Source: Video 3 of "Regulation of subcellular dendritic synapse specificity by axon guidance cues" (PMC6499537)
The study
The authors use two neurons, the dbd sensory neuron and the A08a interneuron, which has a medial and a lateral dendritic arbor. In wild type, dbd contacts only the medial arbor. They express guidance receptors in dbd to shift its axon sideways, and examine its contacts with A08a by microscopy and optogenetics.

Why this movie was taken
It is the optogenetic test in Unc-5 animals. The isolated third-instar CNS (about 72 h after hatching) has Unc-5 and the light-gated channel CsChrimson in dbd (driver also labels some ventral neurons), and the calcium indicator GCaMP6m (grey, brighter when calcium rises) in A08a. A08a axon terminals are shown, anterior left. Top: fed all-trans retinal (ATR), the cofactor Chrimson needs. Bottom: no ATR. 'ON' marks 561 nm light. White arrows mark segments where dbd was confirmed shifted laterally on both sides. Confocal, 4 frames/s, shown at 0.5x speed. Scale bar 20 µm.

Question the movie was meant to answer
Does A08a fluorescence change when the light is given, and does this differ between the two panels?

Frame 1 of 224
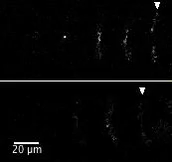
A08a is an interneuron repeated in each segment of the larval nerve cord, and its axon terminals are the readout here. The sensory neuron dbd, a body-wall stretch receptor known from other work to be cholinergic and excitatory, normally contacts A08a's medial dendritic arbor. Unc-5, a receptor for repulsion from midline Netrin, pushes the dbd axon laterally, so the experiment asks whether the displaced axon can still drive A08a. Isolating the CNS should cut dbd axons from their cell bodies and remove natural stretch input, but light can still open CsChrimson in the remaining axons if ATR is present. Depolarised dbd terminals would then release transmitter, and an excited A08a would admit calcium at its own terminals, brightening GCaMP6m.

No "ON" label is present, so this is the state before stimulation. In both preparations A08a terminals form dim, beaded bands across the cord, one per segment, probably strings of presynaptic boutons at low calcium. The ATR terminals look somewhat brighter, and one anterior spot stands out, but a single frame cannot separate calcium from differences in expression or focal depth. Each preparation must be judged against its own baseline, particularly in the arrowed segment. Isolated cords also generate spontaneous activity, so timing relative to light matters, and the driver's ventral neurons could contribute to any response.

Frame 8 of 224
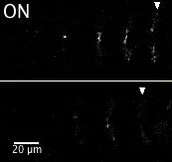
The light has just come on, but A08a terminals show no clear calcium response yet in either preparation. With ATR, CsChrimson in dbd should open within milliseconds and depolarise the axon, and transmitter release should follow almost at once. The slower steps are A08a summing that input, admitting calcium at its boutons and loading GCaMP6m, which can take a good part of the 0.25 s between images. A flat signal this early therefore does not tell us whether the displaced dbd axon can drive A08a.

In the ATR preparation, the terminals have crept up by about a fifth, but half of that came before the light, so the pulse cannot be credited with it. Blue imaging light, which also activates red-shifted channels weakly (PMC12074635), might contribute, or it may be flicker. Terminals without ATR stay near baseline. The bright anterior spot lies in line with the medial part of the bands, about one segment farther forward, so it is probably a bouton cluster of the next A08a.

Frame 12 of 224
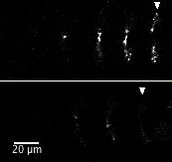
A08a is now excited in the ATR preparation. GCaMP6m along its terminals has more than doubled in one step, in all three well-seen segments and on both sides of the arrowed one, where dbd is known to be displaced. Each confocal image is held for three or four frames, so light and response are only one image, 0.25 s, apart. Calcium has probably entered the boutons through voltage-gated channels as A08a depolarised; whether it fired spikes cannot be seen here.

Without ATR, the terminals stay at baseline, which argues against light alone exciting A08a. The anterior spot brightens too, by about two fifths, as expected if it belongs to the A08a of the next segment, while the dark tissue around the bands does not, so a general gain in brightness is unlikely. All segments rise within the same image. Fictive waves in isolated cords take seconds to travel along the body (PMC4637366), so shared light drive fits far better. Laterally shifted dbd probably still drives A08a, but the driver's ventral neurons could contribute.

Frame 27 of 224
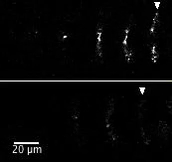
A08a terminals in the ATR preparation still hold most of their raised calcium about 1 s after the rise, though recovery has begun in one segment. The band next to the arrowed one has lost roughly a quarter of its evoked signal, while the most anterior band and both sides of the arrowed segment keep nearly all of theirs. Without ATR, the terminals remain at baseline.

A hold of about a second is no surprise. The light lasted one image at most, but GCaMP6m releases calcium slowly, boutons need time to pump calcium out, and A08a may keep depolarising briefly as transmitter and channel currents fade. These cannot be told apart from terminal calcium alone. The different pace of neighbouring segments suggests that drive or calcium removal differs from one A08a to the next, since the sensor is the same in all of them, although unequal brightness near the display limit could also flatten the start of some decays.

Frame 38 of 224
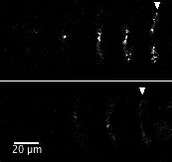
A08a is now recovering in the ATR preparation, as calcium removal from its terminals outpaces entry. About 1.75 s after the rise, all three well-seen segments have lost brightness together, by roughly a tenth over the last 0.75 s, including both sides of the arrowed one. The anterior spot slips slightly as well. The loss is gradual and no bouton drops abruptly, so this looks like fading of the evoked calcium rather than a sudden inhibitory shut-off. The same boutons stay recognisable and in place, so a focus shift or movement is unlikely. Without ATR, A08a shows no delayed rise, only faint flicker.

This is ordinary timing for a brief activation read by a slow indicator, and it needs no sustained firing. A tail of synaptic or circuit drive could still lengthen it. A spontaneous wave normally passes from segment to segment, so a rise and fall shared by all segments fits one poorly.

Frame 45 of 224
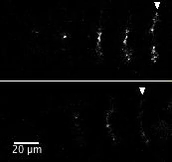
A08a calcium keeps falling in the ATR preparation, as removal from the boutons outpaces entry. The neighbouring segment leads, having now lost more than half of its evoked rise, and its band has visibly thinned. The most anterior band follows, and both sides of the arrowed segment are only a little dimmer, so boutons there hold their calcium longest. No bouton drops abruptly, so A08a is more likely winding down gradually than being switched off by a sudden burst of inhibition.

The anterior spot dims slightly too, which fits its belonging to another A08a that responded with the rest. Without ATR, the terminals only flicker around baseline, so bleaching at this pace is not seen there, and the bands have not moved. About 2.25 s after the rise, terminal calcium alone cannot separate waning A08a activity from slow clearance after activity has stopped. With no new light pulse, this interval adds nothing about whether displaced dbd, rather than the ventral neurons, supplied the drive.

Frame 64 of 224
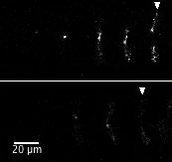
A08a recovers unevenly along the cord in the ATR preparation. Over the last 1.25 s the most anterior band and the segment next to the arrowed one each lost another tenth or more, and both are now well on the way back to where they started. The arrowed segment behaves differently: one side has stopped falling, the other falls only a little, and both remain nearly twice as bright as at the start. Without ATR, the terminals stay dim and show no late response.

About 3.5 s have passed since the rise. That is late for a brief burst seen through GCaMP6m, so the remainder in the arrowed segment may mean that its boutons have settled at a higher resting calcium. Weak continuing activation, for example CsChrimson opened by the blue imaging light or persistent circuit input, could hold it there, as could a slow component of calcium clearance. A second light pulse would test whether A08a can still respond from this level.

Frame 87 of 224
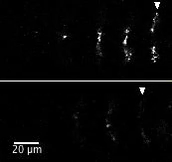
A08a responds to light a second time in the ATR preparation, so its excitation now looks evoked rather than a chance spontaneous event. The slow fall had nearly levelled off when light returned, 5 s after the first pulse. In the next image, 0.25 s later, GCaMP6m brightened in every well-seen band, as it did the first time. The delay fits CsChrimson-driven transmitter release, A08a depolarisation and calcium entry at its boutons.

The rise is clearest in the segment next to the arrowed one. In the arrowed segment it is clear on one side and weaker on the other. Peak levels match those of the first response, but the step is smaller because the terminals started higher, most of all in the arrowed segment. Boutons may be approaching a calcium or sensor ceiling there, or synaptic input may differ between sides. The anterior spot rises slightly with the rest. Without ATR, A08a only flickers. Displaced dbd remains a plausible driver, but the ventral neurons are still not excluded.

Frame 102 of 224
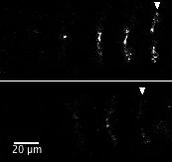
A08a is starting to recover from its second activation in the ATR preparation, as calcium removal from the boutons exceeds entry. One second after the rise, the clearest losses are in the segment next to the arrowed one and on one side of the arrowed segment, each down by about an eighth. The other side of the arrowed segment has fallen half as much, and the most anterior band still holds. The two sides of one segment can therefore clear calcium at different speeds, perhaps because left and right A08a receive different amounts of input or differ in bouton size.

The second response thus resembles the first: a rise within 0.25 s, then a return over seconds, with the neighbouring segment leading and the front band lagging. This repeatability makes a response to the stimulus more likely than a chance shift in resting level. Without ATR, A08a only flickers, with no delayed response. The decay does not tell us whether displaced dbd or the ventral neurons supplied the drive.

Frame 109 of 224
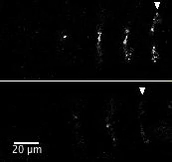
A08a continues to recover from the second activation in the ATR preparation, with calcium leaving its terminals faster than it enters. In only 0.5 s, all three well-seen bands dim together: the segment next to the arrowed one by about an eighth, the most anterior band and both sides of the arrowed segment by roughly a twentieth. The front band, which had held until now, has joined the decline. No bouton switches off, and the same boutons remain recognisable, so a large focus shift or abrupt inhibition is unlikely.

The loss is spread across segments rather than passing along the cord, which fits a common decline after shared drive better than a travelling wave. About 1.5 s after the rise, this is the pace seen after the first pulse, and slow indicator release with calcium extrusion could explain most of it. Without ATR, A08a terminals only flicker. With no light pulse here, the source of the drive, displaced dbd or ventral neurons, remains unresolved.

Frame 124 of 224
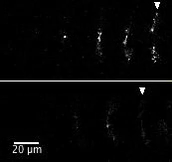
A08a is in the middle of its recovery in the ATR preparation, with calcium removal still clearly ahead of entry about 2.5 s after the second activation. Over the last second, the segment next to the arrowed one has lost about a fifth of its brightness, and the most anterior band and both sides of the arrowed segment about a tenth each. The anterior spot dims in step with them. A fall shared by every terminal, after a rise shared by every terminal, fits clearance of one evoked calcium load in each A08a.

More than half of the evoked signal has now gone from the neighbouring segment and from both sides of the arrowed one, so the evoked calcium is short-lived, and little continuing activity need be assumed. Part of what remains is resting calcium and basal GCaMP6m fluorescence. Without ATR, A08a shows only flicker, with no late response. With no light in this interval, nothing new separates displaced dbd from the ventral neurons as the driver.

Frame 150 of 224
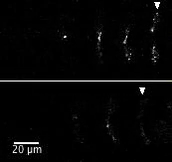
A08a completes most of its recovery between light pulses in the ATR preparation. Over 1.75 s without light, the three well-seen bands lose a further tenth to a sixth of their brightness, then flatten, as calcium removal and entry come close to balance. About 4.25 s after the second activation, the most anterior band is nearly back to where the movie began. The segment next to the arrowed one keeps roughly a third more signal than then, and the arrowed segment still about two thirds more or above.

The evoked signal from the second pulse is therefore essentially gone, and what remains, mainly in the arrowed segment, is a raised resting level left after the first. No wave crosses the segments here, but this stretch is too short to judge: in unstimulated control cords of this study, A08a waves come about once a minute. Without ATR, A08a terminals stay dim and only flicker. The source of the drive remains untested here.

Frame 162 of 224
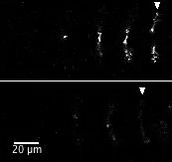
A08a is excited for a third time in the ATR preparation. Its terminals were nearly steady before the light and still close to that level as it came on, then GCaMP6m brightened in all three well-seen bands in the next image, 0.25 s later. Three rises locked to three pulses 5 s apart make coincidence with spontaneous activity very unlikely. They fit CsChrimson-driven transmitter release that depolarises A08a and admits calcium at its boutons.

The neighbouring segment again responds strongly. In the arrowed segment boutons rise on both sides, more on one, so both can be recruited even where dbd is displaced. Peak calcium reaches the level of the earlier responses, also in dimmer boutons that are well below display saturation. This suggests that synaptic depression or channel desensitisation is slight or recovers within 5 s, although the step is smaller than the first where the terminals started higher. Without ATR, A08a stays dim under the same light, so the response depends on functional Chrimson. The driver's ventral neurons, acting directly or through other circuit neurons, remain a possible contributor.

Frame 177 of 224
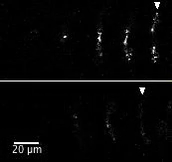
A08a is recovering from the third activation in the ATR preparation, as calcium removal from the boutons exceeds entry. In 1 s without light, the segment next to the arrowed one and one side of the arrowed segment lose almost a fifth of their brightness, and the other side about an eighth. The most anterior band has not yet changed. The arrowed segment gives up its evoked calcium faster this time than after the first pulse, when it had barely fallen after a second.

All three responses share a rise within one image and a return over seconds, as expected if each pulse triggers the same process. The quicker return in the arrowed segment may mean that the later pulses load it with less extra calcium, since it starts higher, or that extrusion is already running faster. Without ATR, A08a terminals only flicker, with no delayed rise. Recovery does not separate displaced dbd from the ventral neurons as the driver.

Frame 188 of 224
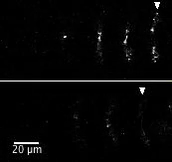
A08a continues to recover from the third activation in the ATR preparation, with calcium removal from its terminals well ahead of entry. In 0.75 s, the segment next to the arrowed one and the most anterior band each lose about a sixth of their brightness, and both sides of the arrowed segment about a tenth. The front band had not changed a second after the rise, so its boutons again hold calcium longest before letting go, as they did after the second pulse. The anterior spot falls with them.

The losses are gradual and no bouton switches off, so clearance of evoked calcium or waning drive fits better than abrupt inhibition. The longer hold at the front could mean larger calcium loads or more prolonged input there, though its brightest boutons lie near the display limit and could hide an early fall. Without ATR, A08a terminals only flicker. This interval adds nothing on whether displaced dbd or the ventral neurons supplied the drive.

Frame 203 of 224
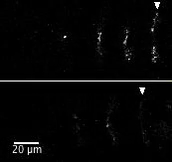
A08a is approaching its between-pulse level in the ATR preparation, with calcium removal from its terminals still ahead of entry but by less in the arrowed segment. Over 1 s without light, the segment next to the arrowed one and the most anterior band lose a further seventh or so of their brightness, and the weaker stretch of the front band thins out. The two sides of the arrowed segment lose less than a tenth.

About 2.75 s after the third activation, the neighbouring segment has given up nearly all of its evoked signal, and the arrowed segment most of it, yet the arrowed segment remains almost twice as bright as at the start of the movie. This raised floor, already present before the third pulse, is thus not evoked afresh by each pulse. It may reflect higher resting calcium, with basal GCaMP6m fluorescence beneath it. Without ATR, A08a terminals only flicker, with no late response. The source of the drive, displaced dbd or the ventral neurons, is not tested here.

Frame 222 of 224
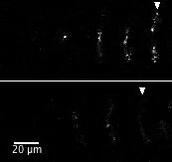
A08a has returned to its between-pulse level in most of the ATR preparation about 4 s after the third activation. The arrowed segment no longer changes, so calcium entry and removal there are close to balance, at almost twice its brightness at the start. The most anterior band still slips by about a seventh and is nearly back to its starting level, and the neighbouring segment keeps roughly a third more than at first. Why the arrowed boutons settle higher is not shown; a lasting rise in resting calcium or weak tonic activation of CsChrimson by the imaging light are candidates.

Across the movie, A08a rose after each of three pulses only with ATR, including in the arrowed segment. Without ATR, terminals only flicker; a response of similar relative size would have been plain there, so only a very weak one could be hidden. Displaced dbd therefore probably still excites A08a, but this movie alone cannot exclude the driver's ventral neurons or show which dendritic arbor receives the input.

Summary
A08a interneurons receive input in each segment of the nerve cord and report their own activation as calcium entering their axon terminals. In the ATR preparation, light should open CsChrimson in dbd, a cholinergic neuron and major input to A08a (PMC9728994); A08a is then depolarised and calcium brightens GCaMP6m in its boutons. Each confocal image, taken every 0.25 s, is held for three or four frames, so the movie covers 15 s of real time. Light came at about 0.5, 5.5 and 10.5 s (frames 8, 83 and 158). Each time, terminals brightened in the very next image (frames 12, 87 and 162), then lost half of the rise in about 1 to 2.5 s. The rises fell in the same image in all three well-seen segments, including the one where dbd was confirmed shifted. Between pulses the most anterior band returned close to its starting level, whereas the arrowed segment stayed almost twice as bright as at first. Without ATR, A08a only flickered throughout.

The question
Yes: A08a fluorescence rises after light with ATR and shows no detectable rise without it. Averaged over the terminals, the ATR signal rose by about 135% at the first pulse and by 54% and 68% at the next two, from a higher starting level; without ATR any change was under about 10%, close to the flicker. The arrowed segment responds on both sides, more weakly on one side at the second pulse. Spontaneous activity is an unlikely cause: in a control recording of this study without TTX, A08a waves come about once a minute and take seconds to pass between segments. The wider inference is only partly supported. Displaced dbd probably excites A08a, as reported for lateral dbd in later work from this group (PMC9728994), but the driver labels other neurons, and terminal calcium cannot show which dendritic arbor received the input. Nor does it show spikes: the study used TTX in some recordings, and whether it was present here is not stated. Each condition is one preparation.

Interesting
1. The arrowed segment keeps a raised floor after the first pulse (frames 64 to 222), while the front band recovers. Resting calcium may have risen, or blue imaging light may activate CsChrimson tonically. The floor is fairly sure, the cause unsure. The ATR control without Unc-5 also stays above its start, so displacement of dbd need not be the reason. Test: image with ATR but no pulses, and vary imaging power.

2. A08a reaches the same peak at all three pulses (frames 12, 87, 162), even in boutons below display saturation, although the steps after the first are smaller. The dbd synapse may recover within 5 s, or boutons may approach a calcium or sensor ceiling. Moderately sure of the pattern. Test: vary pulse intervals and light strength, and record synaptic currents.

3. Segments and sides differ in size and pace: the front band holds longest, the neighbouring segment falls sooner, and one side of the arrowed segment rises less (frame 87). Left and right A08a may receive different dbd input, or sensor level and focal depth may differ. Low confidence in the cause. Test: volumetric imaging with a calcium-insensitive marker, then count dbd contacts on each side.

